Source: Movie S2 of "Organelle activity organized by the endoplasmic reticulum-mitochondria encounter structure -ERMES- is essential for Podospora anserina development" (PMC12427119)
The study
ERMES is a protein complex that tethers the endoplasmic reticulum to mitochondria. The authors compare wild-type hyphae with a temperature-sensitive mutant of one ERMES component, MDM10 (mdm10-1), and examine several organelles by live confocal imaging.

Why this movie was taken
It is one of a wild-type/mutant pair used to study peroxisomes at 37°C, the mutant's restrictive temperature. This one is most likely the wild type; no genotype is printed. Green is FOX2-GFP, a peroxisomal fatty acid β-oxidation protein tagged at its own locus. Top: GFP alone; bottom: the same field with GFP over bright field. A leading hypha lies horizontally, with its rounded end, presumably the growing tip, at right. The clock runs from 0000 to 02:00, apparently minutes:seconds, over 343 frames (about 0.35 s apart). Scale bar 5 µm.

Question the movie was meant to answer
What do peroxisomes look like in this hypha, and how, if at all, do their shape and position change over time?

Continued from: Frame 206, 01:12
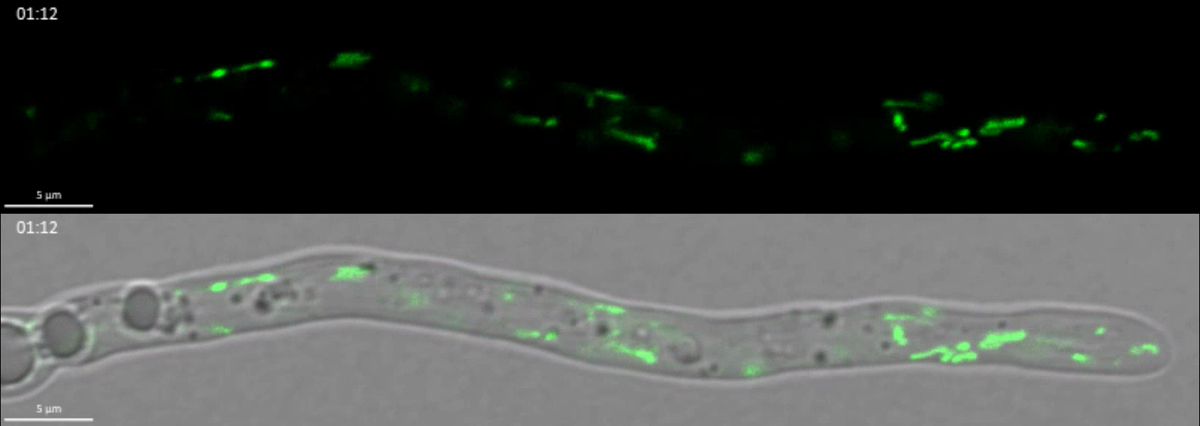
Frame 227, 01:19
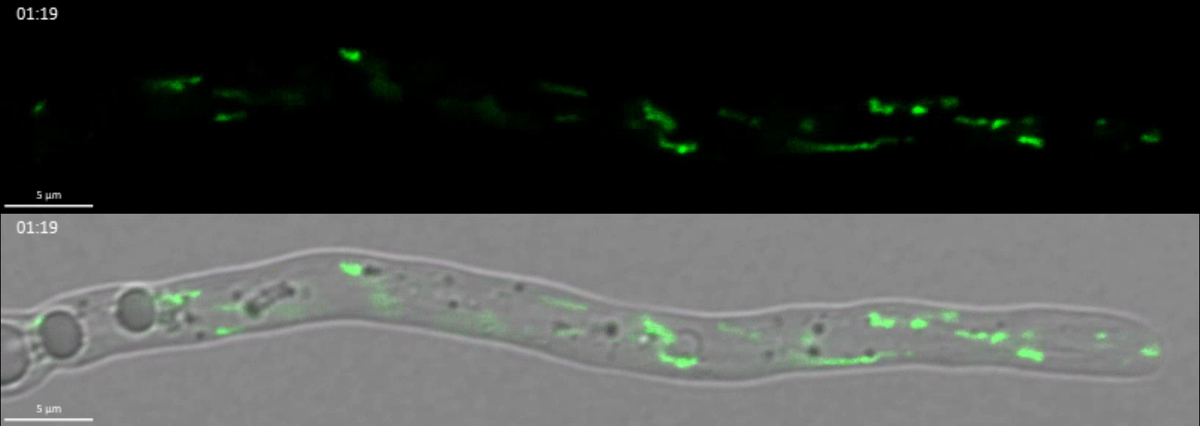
Peroxisomes now leave the rear of the subapical cluster, and one appears to lengthen while moving baseward. At 01:16 a blurred profile lies at the cluster's lower edge; it runs about 2.5 µm baseward within a second, then slows as it extends from roughly 2 to 5 µm, with a fainter stepped tail. Motors probably stretch a tubule whose rear is held, though a second peroxisome following on the same track fits too.

Near the base, the two-ended profile becomes an even line by 01:13 and appears to run past the vacuole, then return tipward by 01:19. Though it dims on the way, this favours one tubule over two sliding rods, with no fission.

From 01:16 peroxisomes bend around the mid-hypha round body, perhaps through contact with it or tracks skirting it. The peroxisome at the bend stays put. The apical group shrinks to one short rod; a lower neighbour runs about 3 µm baseward while the dim dot near 4 µm remains.

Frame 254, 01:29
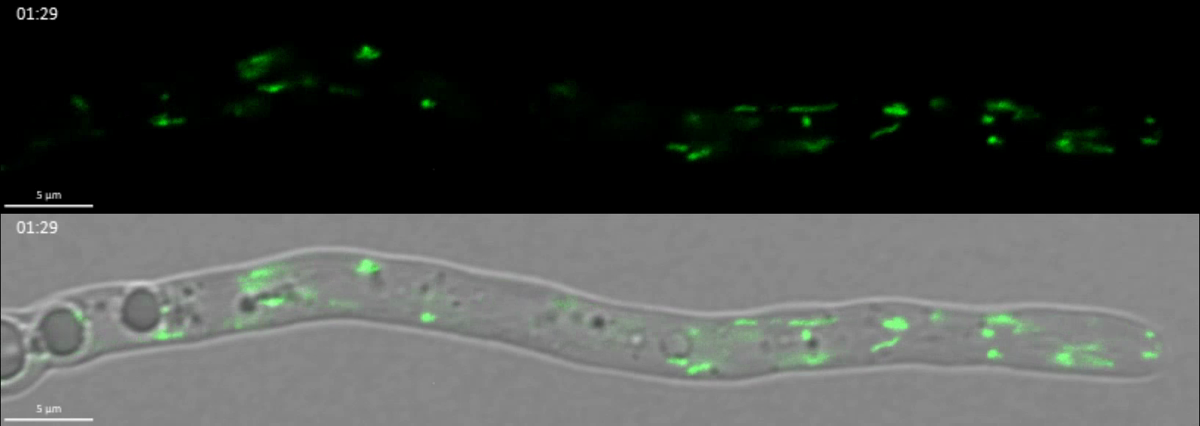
Peroxisomes spread out rather than regather, with runs in both directions breaking the subapical cluster into small groups up to about 28 µm behind the apex. The lower subapical tubule creeps tipward and looks forked at its front at 01:24. By 01:26 a short oblique rod remains there while the longer piece shifts baseward, so fission is possible, though two crossing peroxisomes parting fits as well. The upper row links into a line of about 5.5 µm at 01:23 and is broken a second later, favouring brief contact.

Near the base, a peroxisome moves about 3.5 µm tipward in 4 s, then nearly stalls, as if its motors disengaged or met resistance. The peroxisome at the bend creeps about 1 µm tipward onto a neighbouring dark granule, so its hold is loose.

Rods advance to within 3 µm of the apex by 01:29. The dim dot also appears to reach the dome, so it was probably not fixed. A short apical peroxisome persists.

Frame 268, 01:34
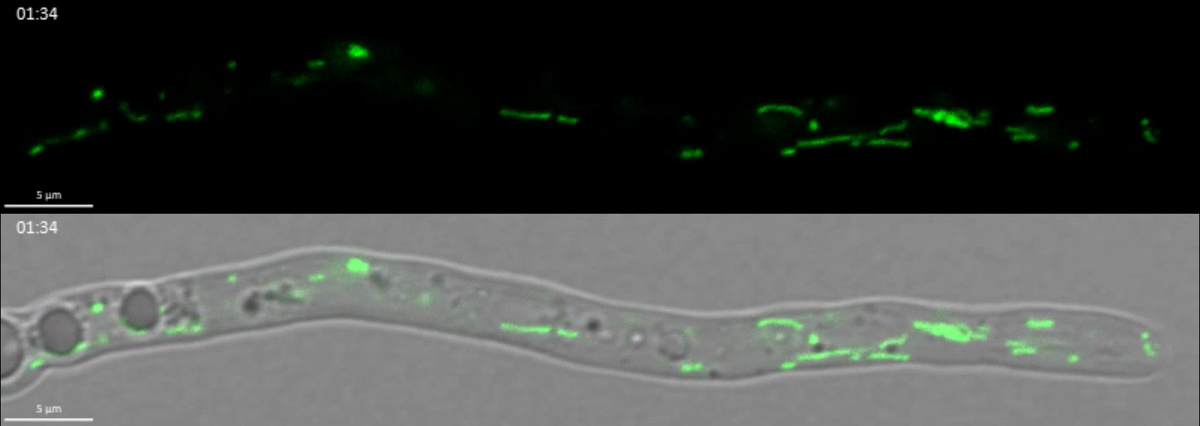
Baseward transport now dominates, and one compact peroxisome makes the longest single run so far. From 01:29 it travels about 14 µm baseward at roughly 3 µm/s, running along the opposite side of the cell from the held peroxisome at the bend with only a brief slowing. Such persistence suits processive motors, probably dynein.

In the lower subapical row, a profile of about 4 µm parts by 01:31. Its leading part, a 2.4 µm rod with a dot just ahead, runs baseward for about 3 s at a steady 2 µm/s, keeping its length and spacing, while the rear piece stays put. The dot and rod may share a thin membrane link or a carrier. Fission or parting neighbours could explain the gap. The rod slides beneath the wavy oblique peroxisome, which barely moves, arguing against bulk flow and favouring crossing organelles over the fission suggested at 01:26. It then lines up with others as a row of about 7 µm.

In the mid-hypha, a 3 µm tubule and trailing rod run baseward at up to about 4 µm/s, then slow, leaving a neighbour behind. Rods just behind the apex withdraw, but the dome group and bend peroxisome persist.

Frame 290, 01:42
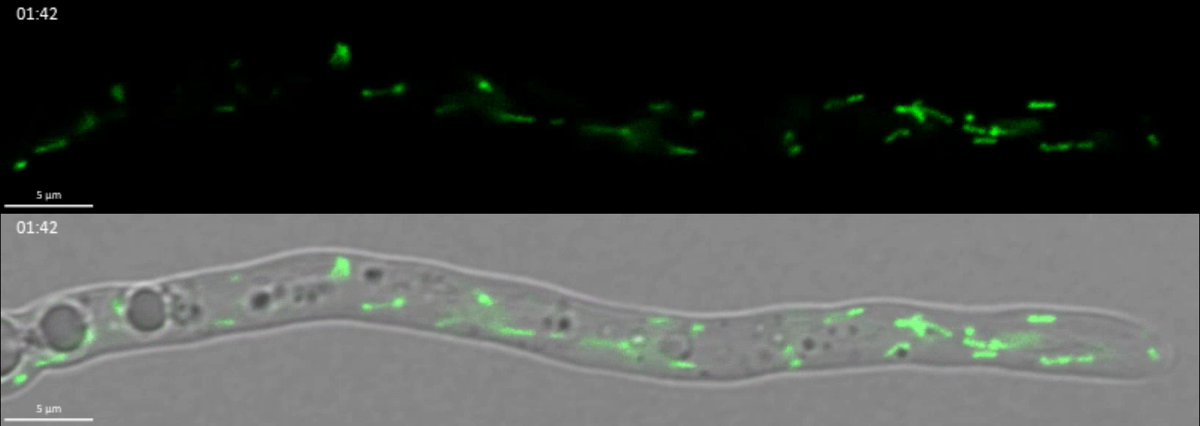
Opposing transport pulls the lower subapical row apart. Its long rear piece runs about 3–4 µm baseward by 01:36, then blurs, probably leaving focus. The front rod briefly forms a fork with the oblique peroxisome, separates by 01:38, and runs about 6 µm tipward in under 2 s, at roughly 3 µm/s, while the oblique one stays. Crossing organelles on different tracks remain likelier than fission. The neighbouring cluster packs tightly by 01:39, then stretches out a tipward arm by 01:42, while a cortical rod close to it hardly moves.

Near the bend, an arched peroxisome appears at 01:35 and straightens within a second into a 3 µm rod, another sign of a flexible membrane. The bend peroxisome spreads into a fan shape and shifts about 1 µm baseward, as a neighbouring row runs toward the base, slows and disperses.

After 01:40, tubular and blurred profiles refill the mid-hypha, perhaps including the departed tubule. The tip group shrinks to about one peroxisome.

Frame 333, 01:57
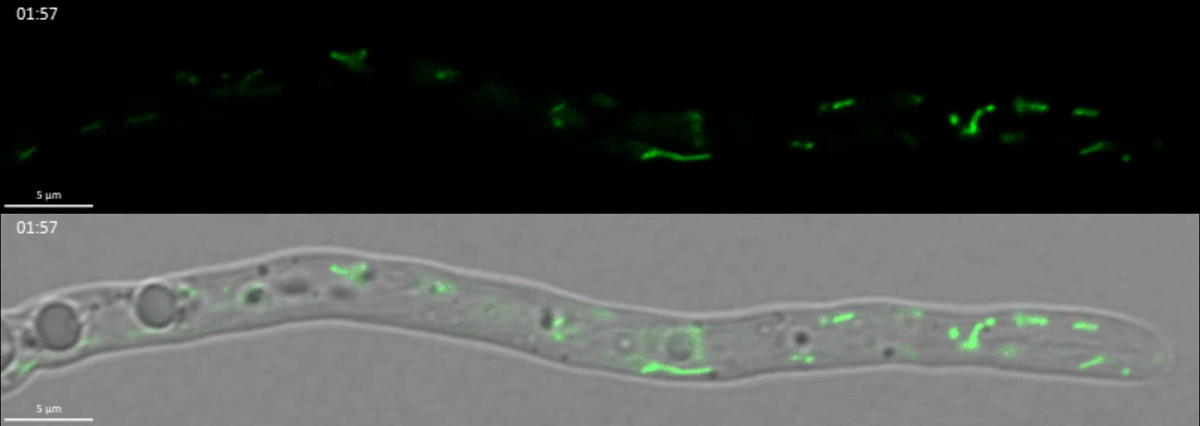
Peroxisomes near the apex move forward and are then held in short lanes, while the mid-hypha shows a tubule leaving and rejoining a bright body. Around 01:46 a thin, smooth profile about 5 µm long slides tipward off that body, and a gap of 2–3 µm opens within about 0.4 s. The body follows and by 01:49 overlaps the thin tubule again, travelling along it as a bright knob. This could be fission followed by renewed contact, or two organelles sliding past each other. The pair then shuttles 2–3 µm along the cortex by the round body, while others outline that body's edge.

A dot runs about 10 µm tipward past the bend in 2.5 s, among the fastest runs here. The bend peroxisome turns from fan to ring-like, then forked, without leaving, consistent with local tethering.

Near the apex, a cortical rod advances about 3 µm by 01:44 and then wavers within about 1 µm, some 5 µm behind the tip, as if motors stall or oppose each other. A dot on the opposite side stays still from 01:49 to 01:54. Between the lanes, an oblique profile gives way to separate rods, then an S-shaped peroxisome. The tip peroxisome is barely visible at 01:57, perhaps out of focus.

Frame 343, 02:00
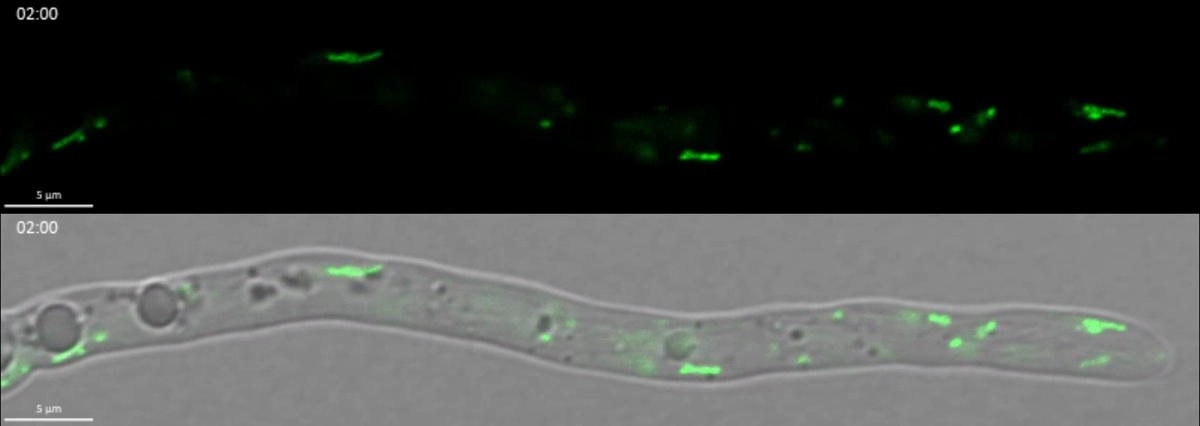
Peroxisomes keep sliding past and joining one another as the movie ends. From 01:59 an upper cortical rod runs about 4 µm tipward in roughly 1.5 s, overtakes the nearly stationary rod ahead and emerges beyond it. Motor-driven passing on closely spaced tracks fits better than fusion. The S-shaped peroxisome folds, straightens and dims, leaving the fork or crossing unresolved.

At the bend, a faint rod approaches tipward and meets the tethered peroxisome, whose fan shape becomes a line of about 3 µm. End-to-end alignment, overlap or fusion could explain this. The mid-hypha tubule advances about 1.5 µm, then shortens to some 2.3 µm by folding, dividing or leaving focus. A faint apical dot remains, so defocus probably explained its near loss.

Over two minutes, this presumably wild-type hypha kept rod-like, flexible peroxisomes in rapid two-way exchange. Their local gatherings were temporary, and neither fission nor fusion was proven.

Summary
In this presumably wild-type hypha, FOX2-GFP marks peroxisomes as flexible rods, dots and apparent tubules that are continually redistributed. Individual runs at about 2–4 µm/s in both directions, with pauses and reversals, fit motors on cytoskeletal tracks, probably microtubules; in Aspergillus nidulans, long peroxisome runs average about 1.7 µm/s (PMC9882315). The longest covers about 14 µm baseward from 01:29. Near neighbours that stay still argue against bulk flow. A subapical cluster present at 0000 loosened and re-formed repeatedly. Peroxisomes lined up at 27 s, split into two groups by 59 s, packed 6–10 µm behind the apex by 01:08, reassembled further back at 01:12, then spread out by 01:29.

Some peroxisomes were held for tens of seconds, and one at the bend for about the last minute. One curled and straightened near the mid-hypha cortex (about 39–56 s) until a rod ran off, leaving a remnant in place, and a small, changing group remained at the dome. Long lines often broke into pieces, though several first slid as units, so some were probably true tubules or linked organelles. Neither fission nor fusion was proven.

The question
The movie answers the question partly. It clearly shows mixed shapes and rapid change in position: elongated profiles at 0000, a long beaded line at 27 s, an arch and short rods at 50 s, dispersed groups at 01:29, and rods up to about 3 µm long at 02:00. The continuous sequence, rather than these five frames, shows the two-way runs and the bending. It does not settle whether long profiles are single tubules, or whether separations are fission; the clearest candidates are the rod leaving the cortical peroxisome at 56 s and the tubule leaving a bright body near 01:46, which met it again within about 2 s. Dimming, overlap and focus changes prevent reliable counts. In the companion peroxisome movie, probably the mutant, most peroxisomes are round dots (median length about 0.6 µm against 1.0 µm here, with about 1% against 17% longer than 2 µm, overlaps included). Neither genotype is printed, and wild-type P. anserina peroxisomes have been described as punctate under other conditions (PMC7175800), so what MDM10 loss does cannot be concluded.

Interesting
1. The bend in the hyphal wall and the texture of the surrounding medium both shift about 4 µm baseward relative to the tip (0000 to 02:00), while the large basal vacuole moves about 2 µm tipward. The tip is therefore advancing at about 2 µm/min in a field kept on it, with vacuoles carried forward. Fairly sure. In the companion movie the tip stays fixed relative to its medium. Slow peroxisome drift thus needs a wall reference. Test: measure growth and peroxisome shape in many hyphae of each confirmed genotype.

2. Peroxisomes occupy the dome at 0000, 27 s, 50 s and 01:29, and faintly at 02:00, although members exchange. Apical capture or track ends could retain them. Persistence is fairly sure; the cause is a guess. Test: photoactivate dome peroxisomes, and label microtubules and actin while perturbing each.

3. Mid-hypha peroxisomes curl, look ring-like and straighten with little displacement, and others follow the edges of round bodies (0000). Local tethering to vacuoles, ER or cortex is possible. Bending is likely, tethering uncertain. Test: fast volumetric imaging with membrane and organelle markers, then loss of candidate tethers.

